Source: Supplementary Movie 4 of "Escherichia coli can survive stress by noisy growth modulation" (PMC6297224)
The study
The authors follow single E. coli cells over many generations in a microfluidic device, the Mother Machine, and ask how expression of the general stress-response sigma factor RpoS and growth rate behave in individual cells in fresh medium.

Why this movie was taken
It uses an alternative RpoS transcriptional reporter, to compare with the main one (PbolA-GFP). Wild-type cells carry a plasmid with GFP under the blc promoter (label Pblc-GFP). Grey is phase contrast; green is GFP, a proxy for RpoS activity, with display ranges chosen for viewing. Cells sit in narrow parallel channels (about 1.4 µm wide, 25 µm long) opening onto a trench that supplies medium; the "mother" cell is at the closed end, farthest from the trench. Characters above the channels are part of the device image. No stress treatment is described. Single panel, 121 frames, 10 min apart, printed clock 0.0 to 20.0 hr. No scale bar.

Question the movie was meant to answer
How do reporter fluorescence and cell growth behave over time in individual channels, and are the two related?

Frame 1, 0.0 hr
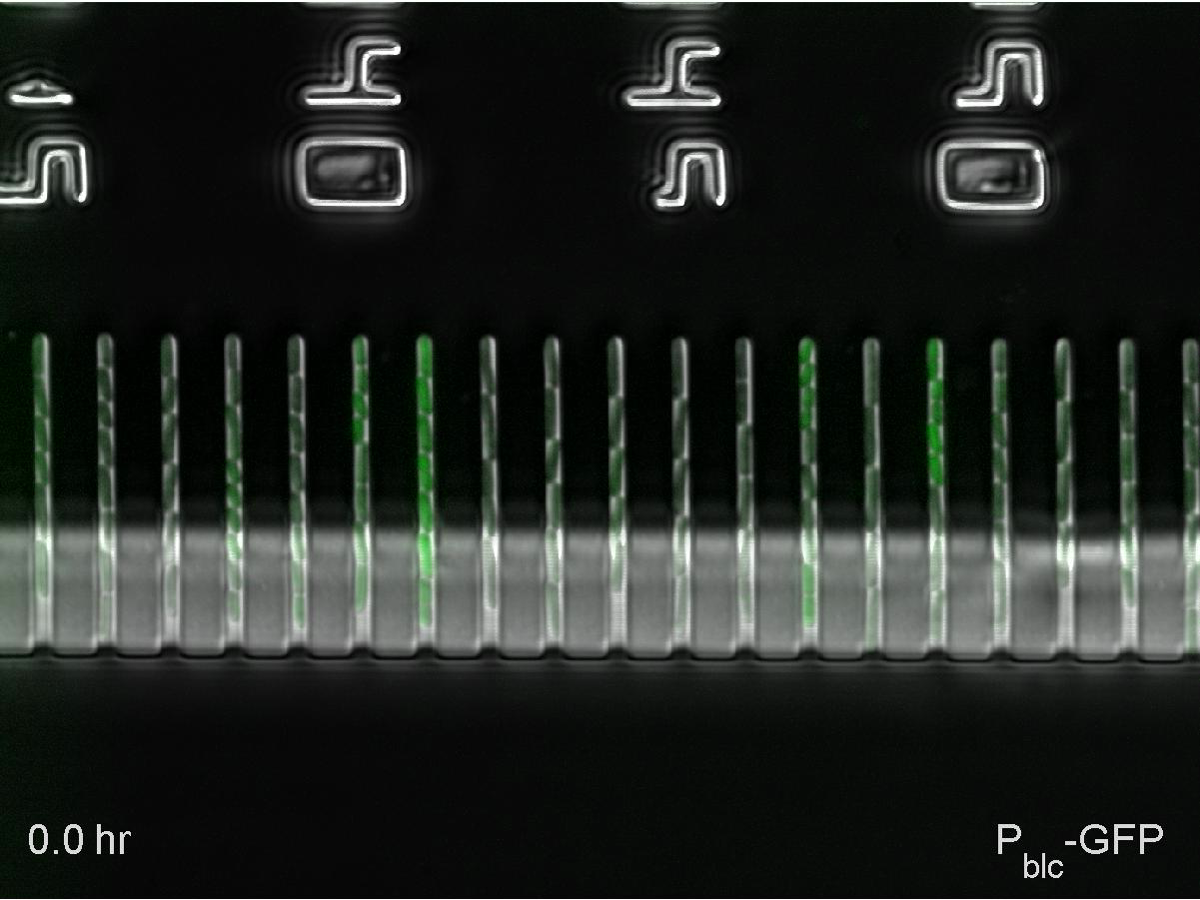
Each channel holds a small lineage of E. coli: the mother at the closed end grows and divides, and her descendants are pushed toward the trench and eventually washed away, while medium reaches her by diffusion past them. In growing E. coli, RpoS is known to be kept scarce, largely because RssB delivers it to the ClpXP protease, and what remains competes with the housekeeping sigma factor for core RNA polymerase. RpoS-bound polymerase transcribes blc, which encodes an outer-membrane lipocalin, so Pblc-GFP reports that activity. If the GFP is stable, as is usual, its level reflects synthesis against dilution by growth, so slow growth alone could brighten a cell. The experiment asks whether activity fluctuates within lineages and whether growth changes with it.

At the start, the cells already differ despite shared medium: most are dim, but a few channels hold bright cells. One lineage is bright along nearly its whole length, as expected if daughters inherit GFP. Another is bright in the mother and her nearest neighbours but dim nearer the trench, and a third has dim cells between bright ones, so relatives can differ too. Some bright cells look short, which may hint at slower growth, but one frame cannot measure growth or say whether GFP is rising or falling.

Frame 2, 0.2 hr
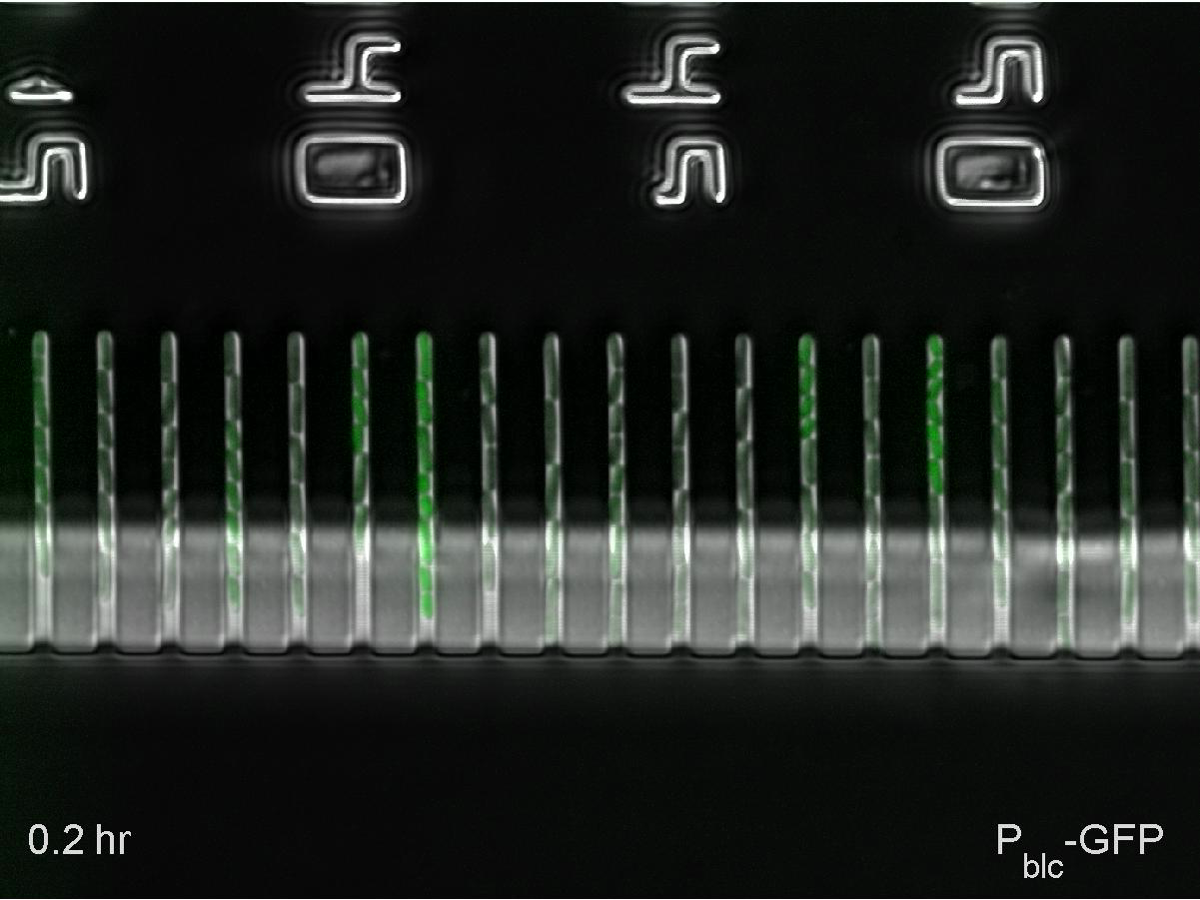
The lineages are growing and shedding descendants, and the bright ones are mostly doing so more slowly. The border between bright cells and their dimmer relatives works as a growth marker. In the brighter of the two lineages that are bright only near the closed end on the "50" side, the bright stretch, mother included, lengthened by only about 4-8% in this frame; in its fainter counterpart it gained about 16%, and the fully bright lineage near "40" about 15%. Dim lineages typically gained about 22%, and some dim mothers appear to have divided. That supports a graded link between high Pblc-GFP and slow growth, but it is one short interval.

In the lineage with dim cells between bright ones, the bright cells nearest the trench are gone. They were probably pushed out, since stable GFP would not vanish in 10 minutes. The bright stretches keep roughly their brightness, so RpoS activity probably persists longer than one frame, although GFP carry-over would look the same. Which comes first, RpoS or slow growth, remains open.

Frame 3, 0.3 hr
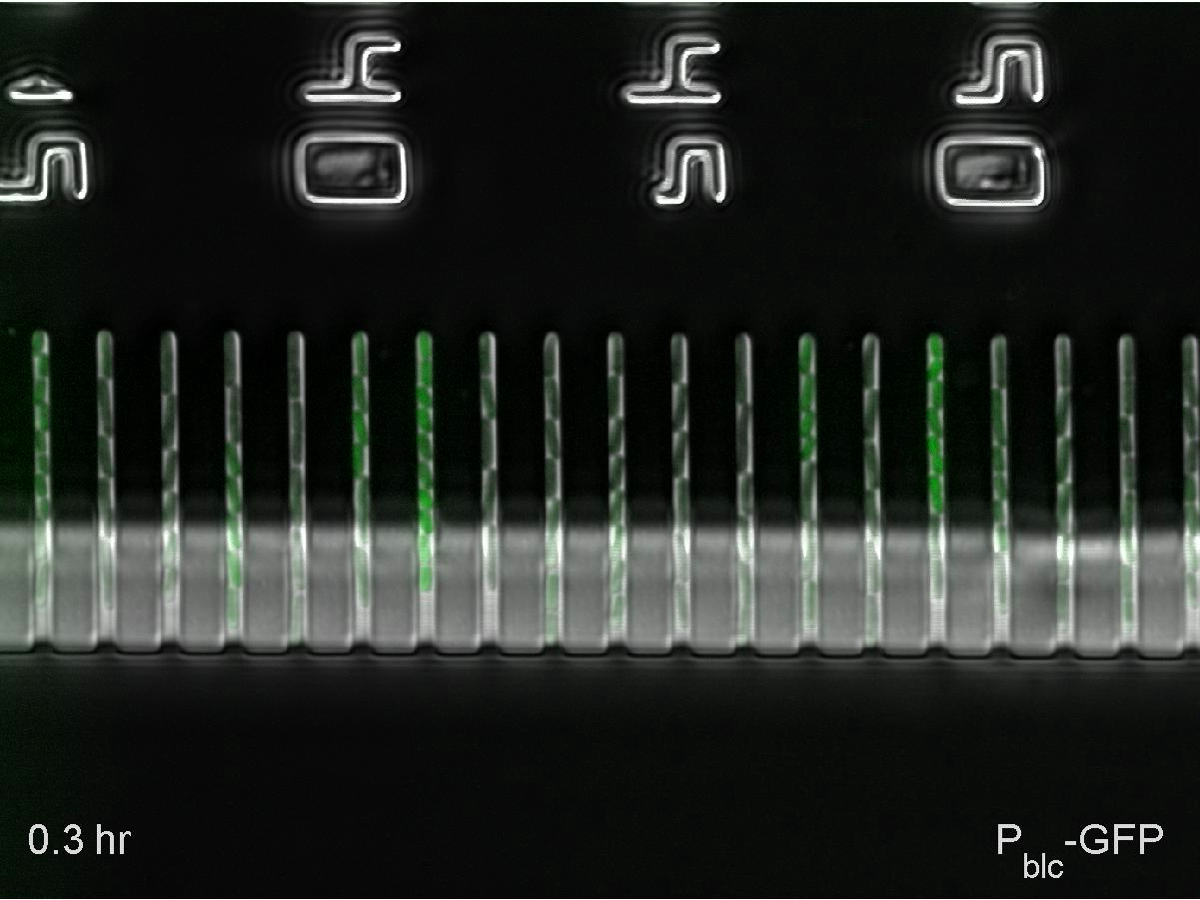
The brightest lineages keep growing, but more slowly than their dim neighbours, so the earlier trend holds for a second interval. Measured by cell borders, the brightest mothers and their nearest relatives lengthened by roughly 10-17%. Two nearby dim lineages lengthened by about 20-27%, and a long dim mother appears to have divided. If sustained, those rates would mean doubling in about 45-75 minutes versus 30-40.

The moderately bright lineage near the "40" label lengthened by about 20-25%, nearly like the dim ones. Probably either the growth cost is graded and appears mainly at high RpoS activity, or these cells carry GFP left from an earlier episode and have already recovered.

High activity is not arrest: in the fully bright lineage, two cells below the mother now show new borders that look like divisions, and its outermost relatives are gone, probably washed out. GFP there stays high, which requires continuing synthesis to offset even slow dilution, though modest fading by eye could be missed.

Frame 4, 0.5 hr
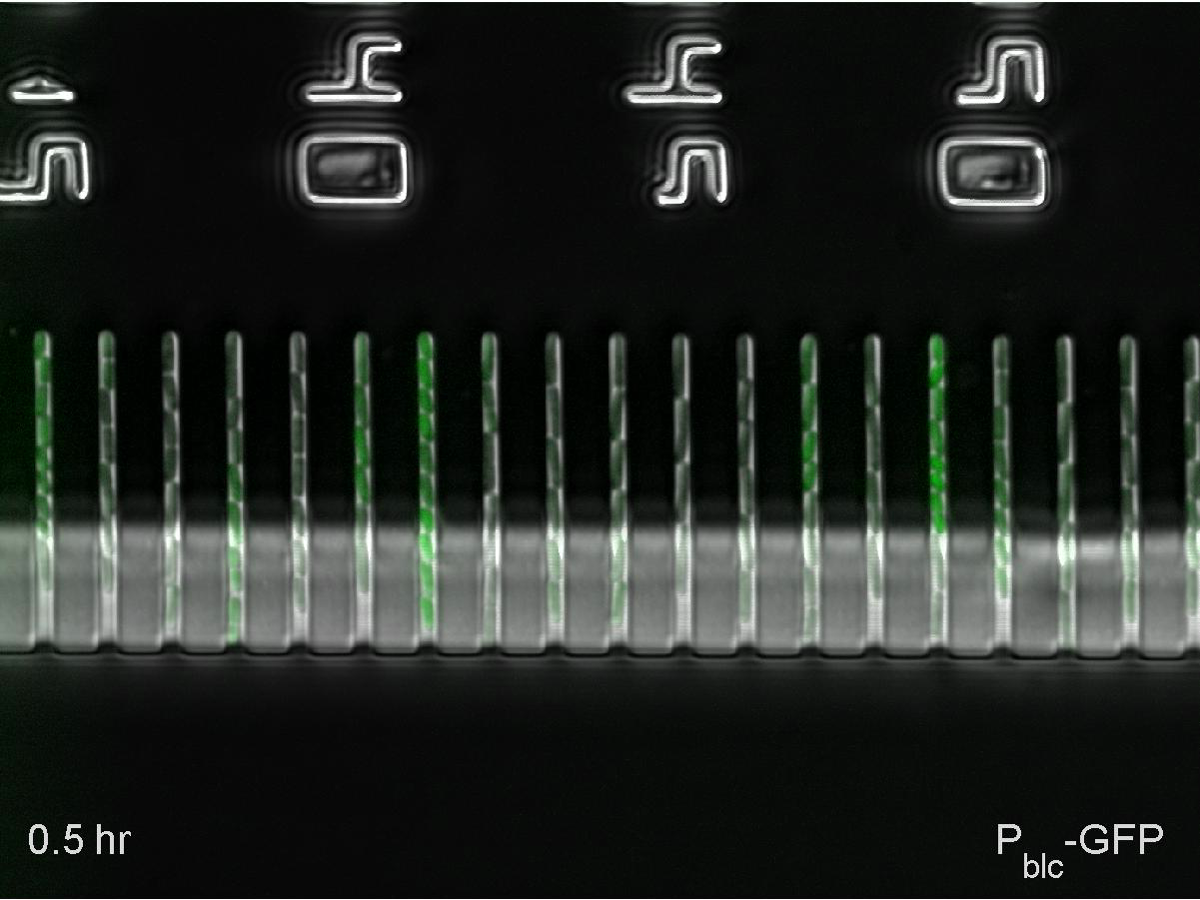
The bright lineages are no longer all slow. In the brightest one near "50", the bright stretch lengthened by about 10-15%, and the fully bright lineage by only about 5-10%. Neighbouring dim lineages grew by roughly 26%. The dimmer of the two "50"-side bright lineages, slow at first, has now lengthened by about 25% for a second interval, and its mother and her nearest relative look fainter. The mother has lost nearly a fifth of her GFP per interval since 0.2 hr, about what dilution at that growth rate would remove with little or no replacement. RpoS-driven synthesis has therefore probably almost stopped there while growth has recovered; both had changed by 0.3 hr, so the frames cannot separate which came first.

In the brightest lineage, new borders farther down suggest divisions yielding short cells, with GFP still high: slow growth, not arrest. Another lineage's brighter descendants have moved to the channel mouth while the mother stays dim, so washout can remove an earlier bright branch without any cell switching off.

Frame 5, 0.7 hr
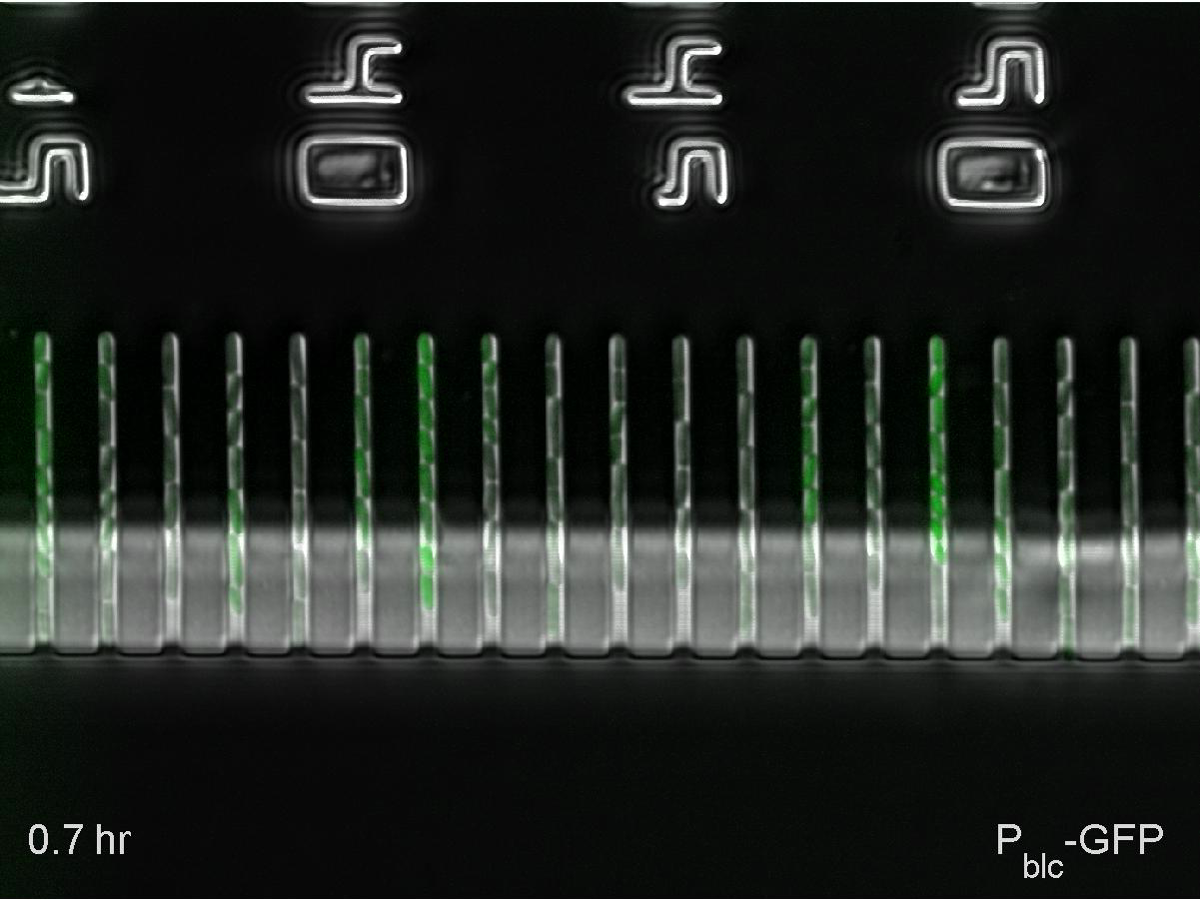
The high-RpoS lineages keep growing more slowly, and one lineage is now switching on. Two channels past "40", a mother that began dim has roughly doubled her Pblc-GFP over the last half hour, and her nearest descendants brighten too. Her lineage's growth has slipped over the same frames from about 20% to 10% per 10 minutes, so the rise and the slowing arrive together to within a frame or two. Slower dilution alone is too weak to double GFP that fast, so synthesis has risen.

In the brightest lineage near "50", the stretch of Pblc-GFP-rich cells lengthened by about 10-15%, while dim lineages gained about 22%. The fainter bright lineage grew by about 20%, nearly the dim rate, so its recovery is holding. New borders there suggest divisions into short cells, and the mother and her nearest relative are fainter than descendants nearer the trench. Probably the cells nearest the closed end are diluting GFP without replacing it, though unequal synthesis could also produce this pattern.

The fully bright lineage has lost its outermost cells, probably to washout, yet its mother remains bright, which fits continued RpoS activity across several frames.

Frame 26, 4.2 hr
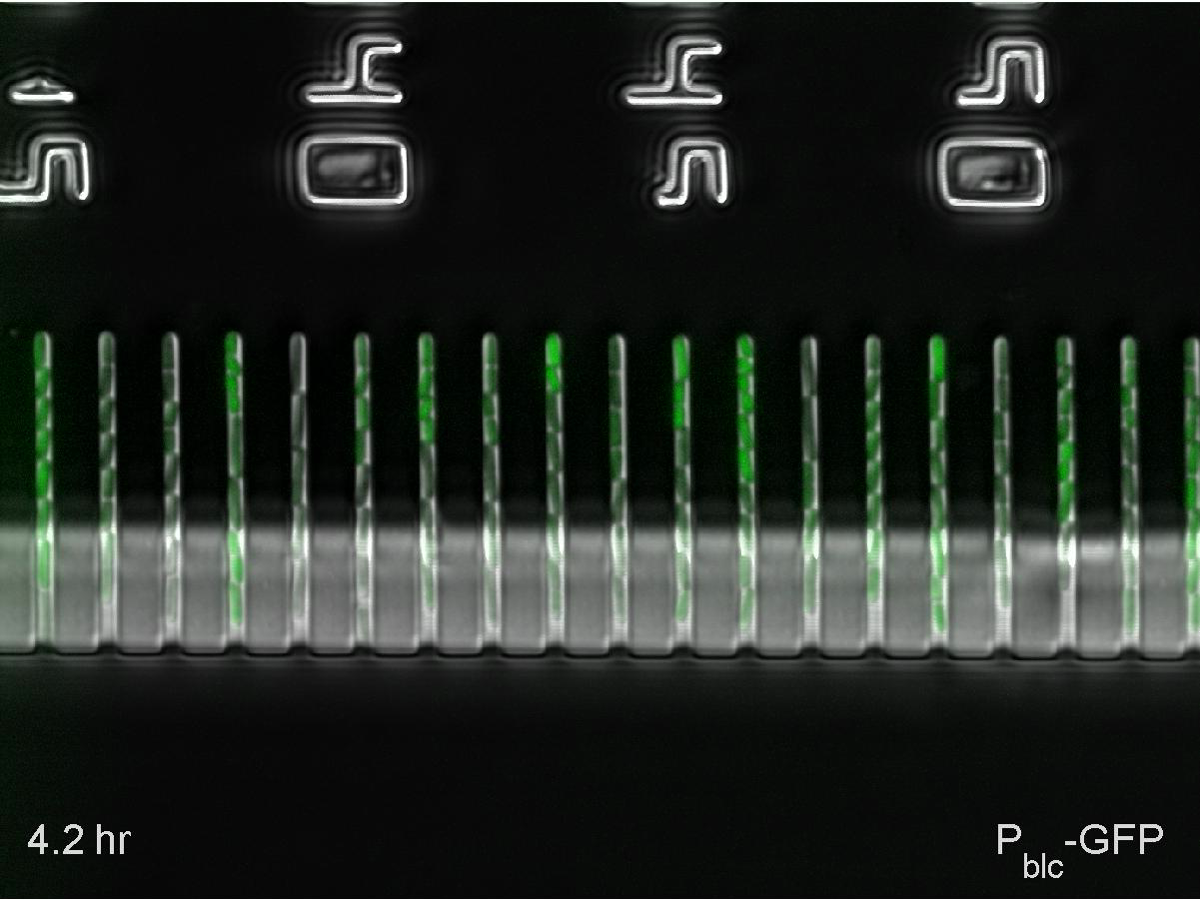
RpoS activity has come and gone in individual lineages rather than being fixed in particular cells. Over these 3.5 hours, several mothers that were dim now carry high Pblc-GFP, including those under "45" and just past it. The "50"-side mother that was already fading is now dim. The lineage that had begun to brighten two channels past "40" completed a whole pulse, peaking near 2 hr before its bright cells were pushed out and a weaker rise began. The formerly fully bright lineage near "40" faded and then brightened again, but only in the mother and her nearest relatives. Since medium is shared and neighbours differ, the cause is probably internal fluctuation in RpoS synthesis, degradation or competition for polymerase.

The brightest mother near "50" stayed bright throughout. Her lineage lengthened about ninefold, so carry-over alone cannot explain her; she has kept making GFP.

Growth slows at nearly the same time as activity rises. Under "45", growth fell from about 27% to 15% per 10 minutes by 2.5 hr, just as GFP began to climb. Just past "45", the bright stretch lengthened only about 10% over the last 20 minutes. Ten-minute frames, and the time GFP needs to mature, leave the order open.

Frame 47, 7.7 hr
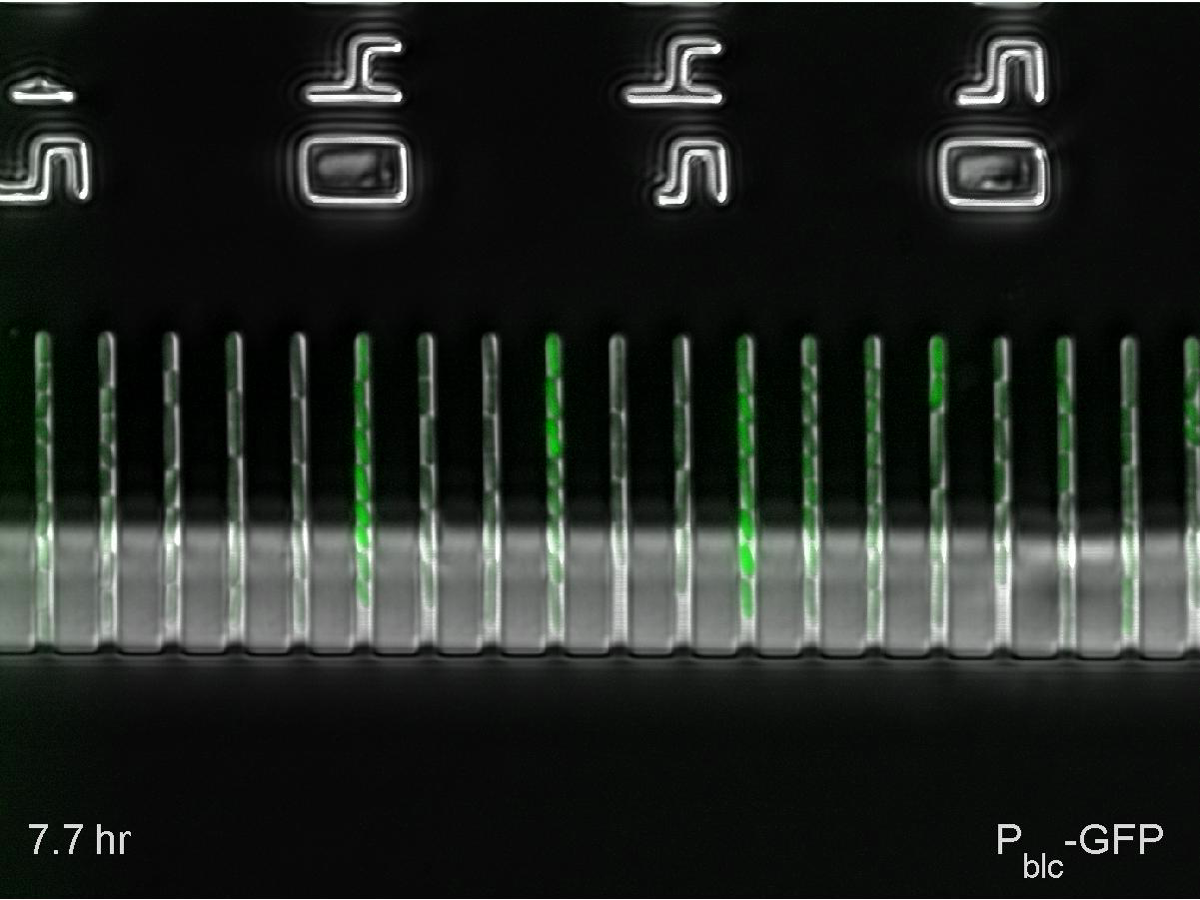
RpoS activity keeps turning over: some lineages have shut down while others have risen, in the same medium. The lineage under "45", bright around its mother at 4.2 hr, now holds dim, long cells, and the one under "40" has become Pblc-GFP-rich along most of its length. Growth alone could clear old GFP: at 40-minute doubling, 3.5 hours dilutes it nearly 40-fold. Under "40", growth dropped from about 25% to under 10% per 10 minutes as GFP rose, around 4 hr.

The lineages between "40" and "45" and near "50" kept their bright mothers for the whole interval. Near "50" the bright stretch is only a few cells long because those cells have almost stopped growing: 2-3% per 10 minutes by the end. The mother lengthened from about 1.8 to 3 µm without a visible division, and never lost her signal. Her faster-growing descendants diluted theirs and moved away, which leaves a sharp border between bright and dim relatives. Continuous activity in a nearly idle cell therefore explains the pattern without a fresh pulse.

Between "40" and "45" the bright stretch lengthened only about 30% in the last 40 minutes. Bright cells here are mostly short beside long dim ones, as expected if slower-growing E. coli are smaller.

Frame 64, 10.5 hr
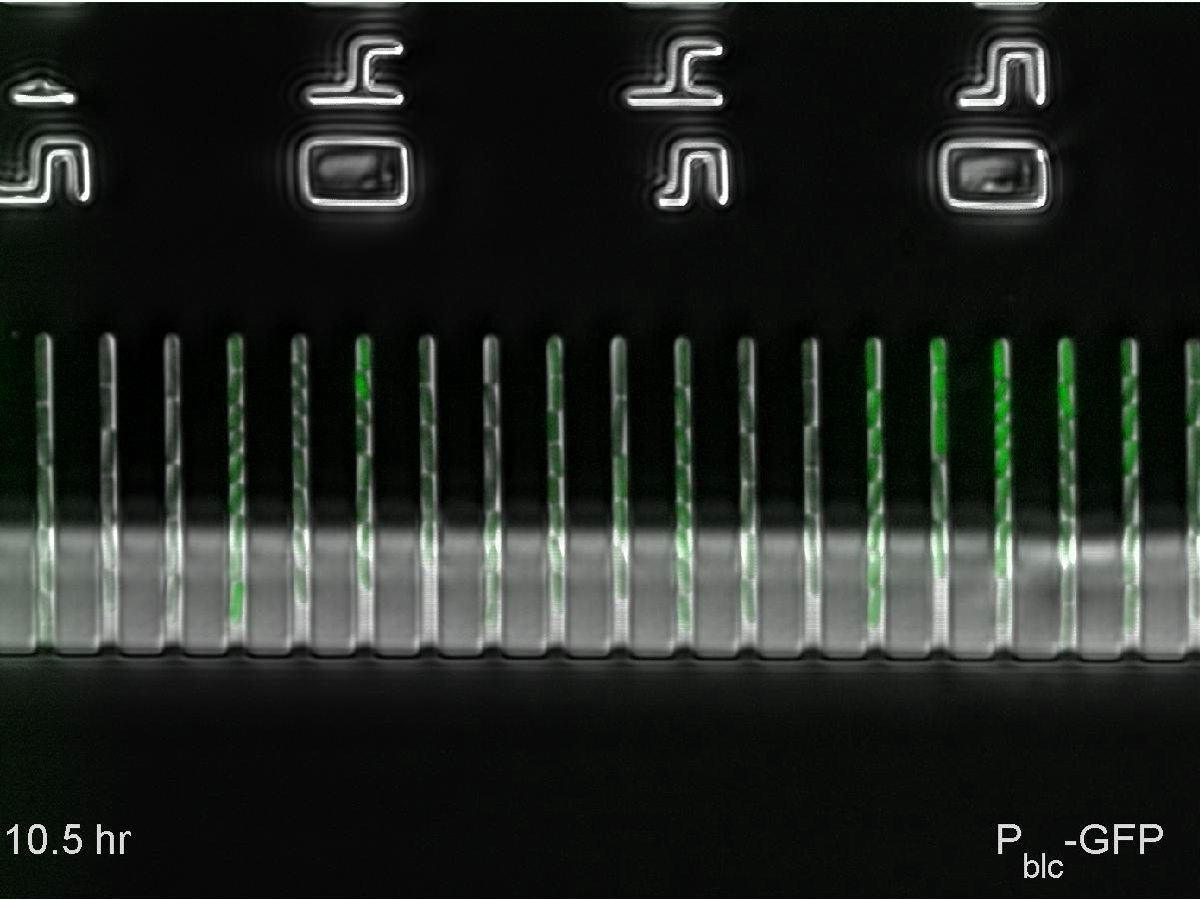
RpoS activity has turned over again. The lineage beside "45", rich in Pblc-GFP at 7.7 hr, is now dim, and the one between "40" and "45" has faded. At 40-minute doubling, 2.8 hours would dilute old GFP about 18-fold, so a drop in synthesis plus growth can explain this. The lineages flanking the persistently bright mother near "50" have switched on. The lineage two channels before "40" pulsed near 9 hr; its bright descendants have since been pushed toward the trench.

Under "50" the onset is well resolved. Growth slipped from about 22% to 14% per 10 minutes by 8.2 hr, when GFP had barely moved; over the next 80 minutes GFP rose more than threefold, in mother and descendants together, and growth settled near 5%. Slowing is thus visible no later than GFP, but GFP accumulates and matures with a delay, so RpoS need not come second.

The long-bright mother near "50" and her bright relatives gained only about 15% over the last 40 minutes and roughly 70% since 7.7 hr. Her stretch holds few, long cells, whereas the newly bright lineage beside her packs in short cells where long dim ones lay, so the link between brightness and short cells is not universal.

